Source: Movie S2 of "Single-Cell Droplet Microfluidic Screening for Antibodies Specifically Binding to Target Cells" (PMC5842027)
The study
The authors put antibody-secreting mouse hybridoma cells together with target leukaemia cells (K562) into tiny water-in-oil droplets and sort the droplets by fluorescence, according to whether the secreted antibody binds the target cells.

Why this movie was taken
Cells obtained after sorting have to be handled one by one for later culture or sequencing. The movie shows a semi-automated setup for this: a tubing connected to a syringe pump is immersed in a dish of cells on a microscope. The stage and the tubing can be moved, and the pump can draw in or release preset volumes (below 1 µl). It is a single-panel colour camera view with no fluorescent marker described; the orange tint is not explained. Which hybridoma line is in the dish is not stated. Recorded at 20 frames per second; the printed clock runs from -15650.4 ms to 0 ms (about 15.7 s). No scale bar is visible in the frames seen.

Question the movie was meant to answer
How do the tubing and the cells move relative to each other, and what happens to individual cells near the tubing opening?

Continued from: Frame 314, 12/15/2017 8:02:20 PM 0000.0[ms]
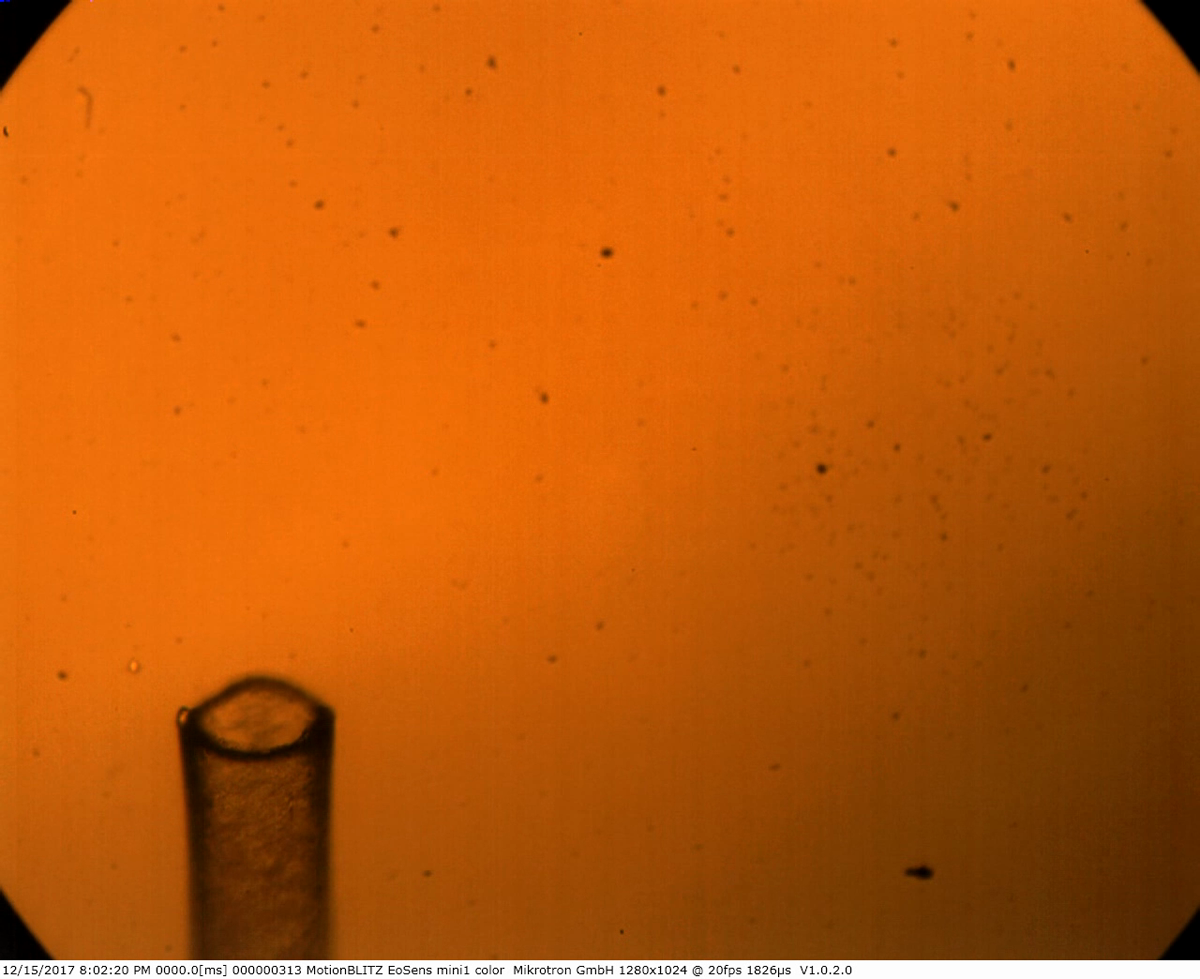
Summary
An antibody-secreting cell is useful only if it is kept apart from its neighbours, because antibody released into open medium mixes. Here, flow through a tubing isolated one cell. The cells, probably hybridomas, lay round and scattered in the source dish. From -15650 ms one loose cell sped up toward the mouth, as converging inflow predicts. It reached the rim near -13250 ms, crossed the opening by about -12350 ms and left a faint trace moving up the shaft at nearly constant speed until about -11050 ms, while most neighbours stayed put. Inflow thus continued until the tubing withdrew, from -11050 ms. The retreat dragged some loose cells along outside; one that overlapped the shaft was not seen again. A jump in the light at -10550 ms suggests the tubing left the liquid. The source population was then moved away, and opaque walls crossed the view from -9550 to about -9300 ms. The stage stopped near -8200 ms, and no resident cells were seen. An opposite light change at about -5250 ms suggests the tubing met the new liquid. The mouth appeared at about -4000 ms, advanced in steps and was still by about -3000 ms. One cell then came down the shaft by -750 ms, crossed the opening at -600 ms and moved away, slowing, until 0 ms.

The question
The movie answers most of this. In the source dish one cell moves toward and into a stationary tubing (-15650 to about -11050 ms), then the tubing retreats from mostly stationary cells (-11050 to -10900 ms), and the stage carries the population away (by -10050 ms). Near the mouth, one loose cell is drawn in, most settled cells stay, and some unattached cells are pulled along outside. At the destination one cell is expelled from a stationary tubing (-750 to 0 ms), four to five times faster inside the shaft than it entered. The cell was out of sight between these traces, so the released cell is very likely, not certainly, the captured one. Pump flow and contact with the liquid are inferred, and viability is not tested.

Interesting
1. Neighbouring cells differed in mobility: the triplet stayed while a single cell entered. Weak adhesion or height above the floor could explain this, and picking might then favour less adherent or less settled cells. In a pipette assay on monocytes, cells on one surface needed widely different suction to lift (PMC4208850). Here the difference is clear, the cause uncertain. Testing: measure cell height and detachment flow, and compare antibody secretion and viability of picked and unpicked cells.

2. A bright body stayed on the rim, apparently from source dish to destination, through the probable liquid crossings and the outflow. It is more likely a burr or stuck debris, but a carried-over cell would spoil single-cell origin, as would the shaft-overlapping cell lost from view. Confidence is low. Testing: image a clean tubing, stain with membrane and DNA dyes, or mix two labelled lines and genotype the wells.

3. The cell entered near the lumen's midline but left about three cell diameters to one side. Sinking should move it along a vertical line of sight, not sideways in the view, so a bend in the tubing or handling in transit is likelier, or a different cell. The offset is clear, the cause uncertain. Testing: use fluorescent cells in clear tubing, vary the holding time and tubing shape, and record release volume, exit position and later growth.

